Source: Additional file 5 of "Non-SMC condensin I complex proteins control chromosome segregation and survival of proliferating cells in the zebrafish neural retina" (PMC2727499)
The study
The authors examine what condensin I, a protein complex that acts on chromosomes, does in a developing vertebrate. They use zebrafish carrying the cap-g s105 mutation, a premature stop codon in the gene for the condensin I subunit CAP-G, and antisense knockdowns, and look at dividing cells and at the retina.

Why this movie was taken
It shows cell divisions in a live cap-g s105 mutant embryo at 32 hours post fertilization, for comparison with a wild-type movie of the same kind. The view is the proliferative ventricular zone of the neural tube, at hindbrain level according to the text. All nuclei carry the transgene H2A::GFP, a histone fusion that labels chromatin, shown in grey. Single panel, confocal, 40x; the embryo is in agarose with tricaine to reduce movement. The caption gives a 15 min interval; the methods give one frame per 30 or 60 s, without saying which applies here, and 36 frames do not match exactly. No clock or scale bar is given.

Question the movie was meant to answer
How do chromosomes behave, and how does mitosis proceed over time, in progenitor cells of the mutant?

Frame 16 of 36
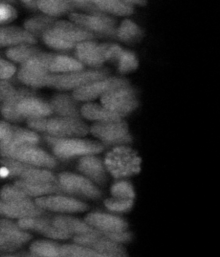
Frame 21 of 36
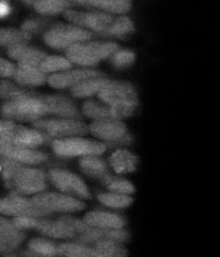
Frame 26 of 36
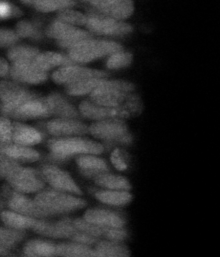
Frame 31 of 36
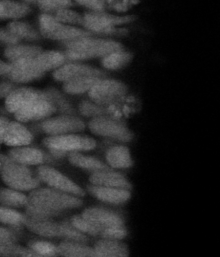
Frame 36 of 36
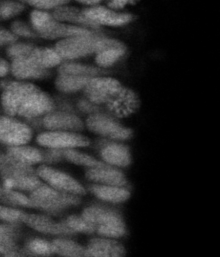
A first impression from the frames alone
Possible passage from chromosome cluster to one smooth nucleus with no visible plate, anaphase or sister. Seen: a broad granular mass draws into a knobbly cluster (19-21), fades to a hollow disc (22-24), returns as an uneven crescent (26) and smooths into one rounded nucleus (27-31). No edge-on plate and no second chromatin set appear beside it. Known: condensin loss hinders sister separation, and cells can leave mitosis without segregating. Inference: the leading reading is a spindle tilted through the plane, with the sister hidden. Mitotic exit without segregation, or a neighbour entering focus in frames 25-26, remains possible. The crescent's small size argues against a full unsegregated set, but one section cannot measure DNA content.

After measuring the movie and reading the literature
A division that probably left the focal plane
In a condensin-mutant fish embryo one dividing cell seems to turn into a single nucleus without splitting, but a dividing cell in the normal embryo fades and returns in a similar way while its second daughter is visible, so a second daughter hidden outside the single optical slice is the likeliest, though untested, reason.

What cannot be tested comes first: there is one optical plane, so a hidden sister, cytokinesis and DNA content are all out of reach. What is seen concerns one cell.

That sequence is real. A broad chromosome mass contracts at frames 20-21, fades to a dim disc at 22-25, returns as a crescent at 26 and is a smooth nucleus by 31. Core signal, relative to interphase tissue, goes 1.21, 0.71, 1.24. Bleaching is smooth and neighbours stay bright. The crescent lies inside the disc's outline and continues its bright points, so a neighbour is unlikely.

The likeliest meaning is division out of the slice. In 1 of 3 wild-type mitoses a rosette also collapses in brightness, becomes a disc with a crescent and smooths into a nucleus, and there the second set is visible. Another wild-type plate fades without visible products before the movie ends. A second mutant cell makes the disc-to-crescent passage. The returned nucleus matches a mutant neighbour in section and is about half the rosette, though larger than the wild-type daughter.

Two counts speak against a wholly normal division. Two clean sets in one plane appear in 2 of 3 wild-type mitoses but 0 of 5 mutant ones, or 1 of 5 if two connected pieces are counted (p = 0.11 or 0.46). And the middle of the cell stays at 0.68-0.74 in 3 of 3 mutant cells against 0.10-0.34 in 3 of 3 wild-type cells (p = 0.1). General haze does not explain this, since mutant tissue gaps are no brighter overall, but tilt and stage are unmatched. Poor separation out of plane therefore gets about 0.32 and ordinary separation about 0.5. Exit without segregation stays at about 0.12: an unseparated mass would have to leave and re-enter the slice.

The first reader's two lower nuclei are probably not sisters, since each traces to its own mitotic figure.

The paper's Figure 4B shows two mutant cells with separated sets; Figure 4A shows reduced separation and 7D a bridge after loss of CAP-H and CAP-D2. It infers non-disjunction from 4C cells but tracks no single-nucleus exit. The nearest opened paper, on chicken cells after rapid condensin loss, already shows exit without segregation. What remains new would be that event in a live embryo, and this movie does not establish it. I score the apparent missing sister as a limit of single-plane imaging.

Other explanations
1. Out-of-plane division with reduced separation or bridges, chromatin staying near the slice: about 0.32. For: brighter mid-cell in 3 of 3 mutant v 0 of 3 wild-type cells; 1 mutant cell with two connected pieces; reduced separation and bridges in the paper's Figures 4A and 7D, gastrula. Against: axial blur can do the same, no bridge is resolved in the target, tilt differs. 
2. Mitotic exit without segregation, one tetraploid nucleus: about 0.12. For: no sister seen; 0 of 5 clean pairs in the mutant; the paper's 4C rise from 3.5% to 15.5% in retina; known in cultured cells; final nucleus is larger in section than the one wild-type daughter. Against: masked in-plane signal falls 780 to 265 and then recovers, so the mass would have to move in z; the nucleus is not larger than a mutant neighbour. 
3. A neighbour entering focus at 25-26: about 0.05. Against: same outline, matching bright points, correlations 0.91-0.95, no sliding object in kymographs. 
4. Global focus change, bleaching or splice: about 0.01. Against: neighbours stay in place and bright, even frame differences.

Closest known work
Nearest: PMC5868952 (opened, passages). Rapid SMC2 loss in chicken DT40 cells: no recognisable anaphase, live-imaged exit without proper segregation, later polyploid cells. Same as rival 2; differs in cultured cells and loss of both condensins. All that would be left as new is the same event in a live cap-g embryo, which this movie does not establish. 
PMC2727499 (opened): same mutant; delay, reduced separation, 4C nuclei; covers rival 1 in kind. 
PMC3814721 (opened, passages): zebrafish retinal progenitors delayed in prometaphase after centrosomal gene loss; different genes. 
PMC7723410 (not opened, abstract only): Smc5 loss in mouse neural progenitors, DNA bridges and missegregation.

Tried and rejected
Watershed sizes leaked into the tissue (areas above 9,000 px2), replaced by ray outlines, still leaky in places (upper low nucleus, frame 30). The 15-px mask caps areas. First crops cut the target. The claim that wild type shows the same mid-cell dimness was tested and did not hold: wild type goes darker. Global haze as the reason was tested and not supported. Texture of the dim disc (0.048-0.063) is no higher than smooth interphase nuclei (0.075-0.096 with edges included), so it is not evidence of chromosomes in the slice. Times are given in frames because the interval is uncertain.

